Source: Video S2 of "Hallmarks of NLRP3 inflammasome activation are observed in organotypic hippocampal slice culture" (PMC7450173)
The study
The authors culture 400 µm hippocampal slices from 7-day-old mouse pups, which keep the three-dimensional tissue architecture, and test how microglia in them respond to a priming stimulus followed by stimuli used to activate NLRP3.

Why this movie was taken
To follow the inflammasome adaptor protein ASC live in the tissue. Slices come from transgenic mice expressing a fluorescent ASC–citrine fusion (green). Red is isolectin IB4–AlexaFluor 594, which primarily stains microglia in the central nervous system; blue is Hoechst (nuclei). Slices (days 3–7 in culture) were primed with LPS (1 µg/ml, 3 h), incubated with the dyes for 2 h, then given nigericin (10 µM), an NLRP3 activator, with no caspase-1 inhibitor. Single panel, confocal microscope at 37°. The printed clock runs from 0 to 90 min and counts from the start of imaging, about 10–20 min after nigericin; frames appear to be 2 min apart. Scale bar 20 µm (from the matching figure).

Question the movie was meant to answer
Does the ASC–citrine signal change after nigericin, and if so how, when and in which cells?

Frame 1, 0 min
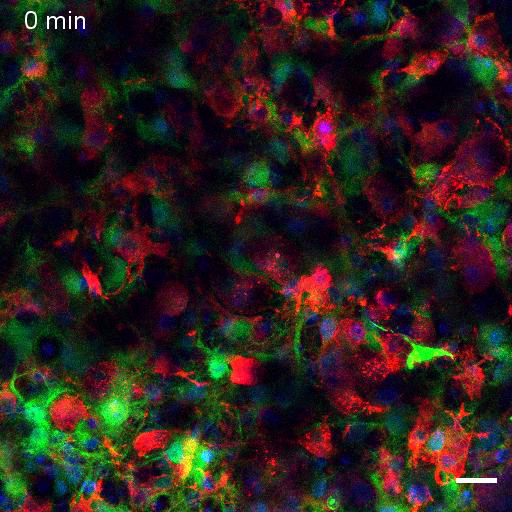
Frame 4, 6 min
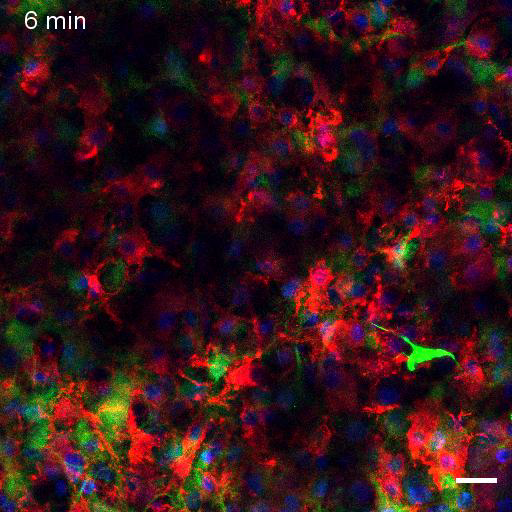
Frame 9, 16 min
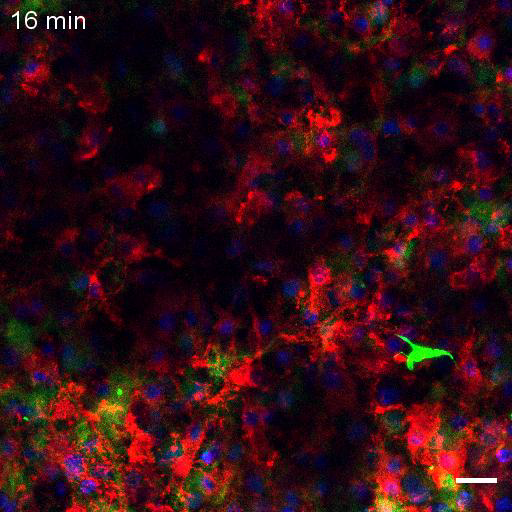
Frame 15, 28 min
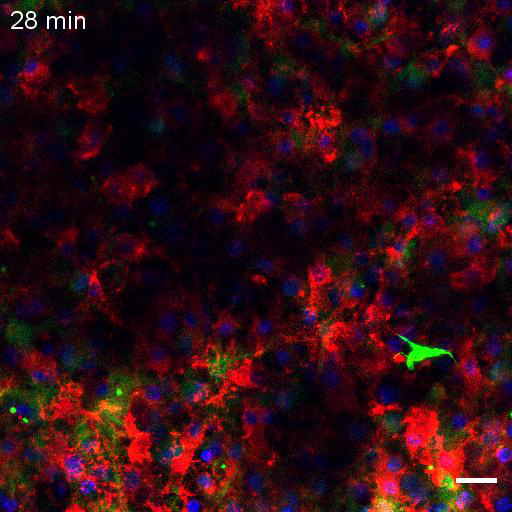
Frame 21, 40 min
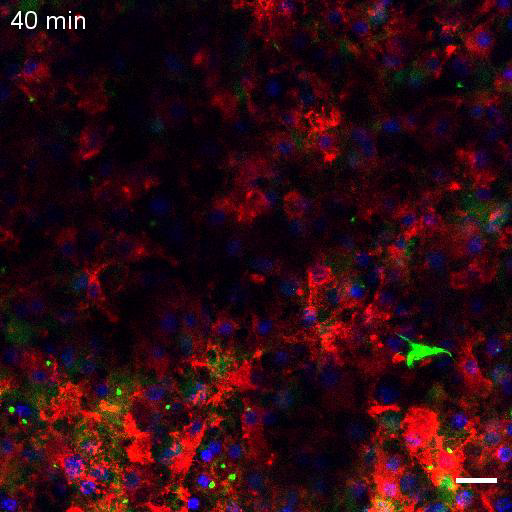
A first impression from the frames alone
The cell with the most ASC-citrine fades without ever forming a large speck. Seen: the brightest reporter cell stays filled while dimmer neighbours form specks, then fades gradually from about 40 min to a faint blur at 90 min. Once it is no longer saturated, no dominant speck is visible. Inference: a high ASC level is not sufficient; upstream NLRP3 may be missing, or this may be a non-microglial or infiltrating cell. Slow leak, bleaching or depth could explain the fading.

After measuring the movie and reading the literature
Bright ASC object is probably a pre-existing aggregate
One very bright green object in a brain slice fades without forming a large speck; it looks like the large ASC clumps the authors report even in untreated slices, and all ten large green patches measured fade too, so it is weak evidence about why cells fail to form specks.

What cannot be tested comes first. There is one object in one movie, with no depth stack, no cell marker or solubility test on it, and no live untreated control. What it is and why it fades are inferences.

What is seen. The angular object right of centre has the largest saturated green area in the field and fades to 13% of its 10-min signal by 90 min, with no dominant speck. So the description is largely right. Three measurements narrow it. The interior stays clipped to about 50-54 min, hiding any early speck. A small dim punctum sits in the remnant from about 70 min. And the fade is ordinary here: 10 of 10 large green patches, including this one, keep only 2-9% of their 20-min intensity.

What it probably is. The first reader took it for a cell full of free ASC that failed to respond. The paper states that large ASC-citrine aggregates occur in every reporter slice, even untreated, and were excluded from speck counts. Figure 2c shows such spiky, angular bodies apart from Iba1-positive microglia, with and without nigericin. This object matches in shape, low IB4 and lack of a visible nucleus, although compression weakens the marker reading. I put an aggregate at about 70%. Its ASC would then be already assembled, and lack of a new speck would say nothing about NLRP3.

Evidence against me. Compact spots keep a median 71% over the window in which this object keeps 19% (23 spots; 2 keep under 30%). A stable aggregate should also persist unless it left the imaged depth. That is plausible: loss runs right to left, edges soften, new structures appear nearby, and one process dims, brightens and dims again. But sideways movement could mimic the rebrightening, clipping can make thin parts seem to fade first, and the figure is described as a projection. I therefore give depth change only about 55% as the main cause, with bleaching and leak remaining. Surrounding green falls without a halo, which speaks against, but does not exclude, leak.

Placement. The other movie is fixed wild-type tissue; Figures 1, 3 and 4 contain no reporter tissue; the Figure S2 images could not be opened, only their legend. Overexpressed ASC aggregating without receptor activation is stated in PMC4917984. The nearest known result is the source paper itself, and this object's fading is visible, uncommented, in Figure 2a. A non-microglial cell lacking NLRP3 remains possible but would be expected. Low interest.

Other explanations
1. Non-microglial cell filled with soluble ASC and lacking NLRP3: about 17%. For: cell-like outline, low IB4, fades like other diffuse patches (10 of 10) rather than like specks. Against: no visible nucleus; the paper calls such bodies aggregates. No stain.
2. Microglial or infiltrating cell resisting speck formation: about 5%. Against: low IB4. Untested.
3. Converted cell whose speck was hidden by clipping or depth: about 8%. For: dim punctum from frame 36; clipped interior. Against: punctum far dimmer than most specks.
(Identity rivals above add to 100% with the aggregate.)
Cause of fading, other than depth: bleaching as main cause about 25%; for, all diffuse green declines; against, 21 of 23 spots keep at least 30% (rounded) against 19% here, though geometry and clipping differ. Slow leak about 20%; against, green in rings 8-14 and 14-22 px away falls (5.6 to 2.3 and 3.9 to 1.1, frames 17-46), no halo, but dilution could hide it.

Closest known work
Nearest: PMC7450173 (source, opened): same line, tissue and kind of large spontaneous body. Left as new: only the time course of one such object, whose cause is not established.
PMC4917984 (opened, passages): overexpressed full-length ASC can aggregate without an activated receptor; macrophages, not brain.
PMC10690566 (opened, passages): overexpression gives larger specks with filaments; diverse ASC assemblies; not tissue.
The original reporter-mouse paper (source's reference 36) was not found in two searches and was not read.

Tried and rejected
Lateral drift as cause: under 3 px. Local leak halo: not found. Sudden jump or splice: the decline is gradual; frames 1-6 show a field-wide content change in red and blue (correlations 0.55-0.82). Positive control: the spot filter finds 26 late spots and the neighbours at y 390, x 394 and y 380, x 469. 'Fading is special to this object' rejected: 10 of 10 patches fade. 'Shared fading proves depth change' also rejected: bleaching or lysis would do the same. The y 480, x 475 entry in a check is the scale bar. Onset frames in a check not used, as early diffuse green corrupts them. A check crashed; rerun as a check. Testing speck probability against starting citrine was not possible: clipping, depth and unstained cells.

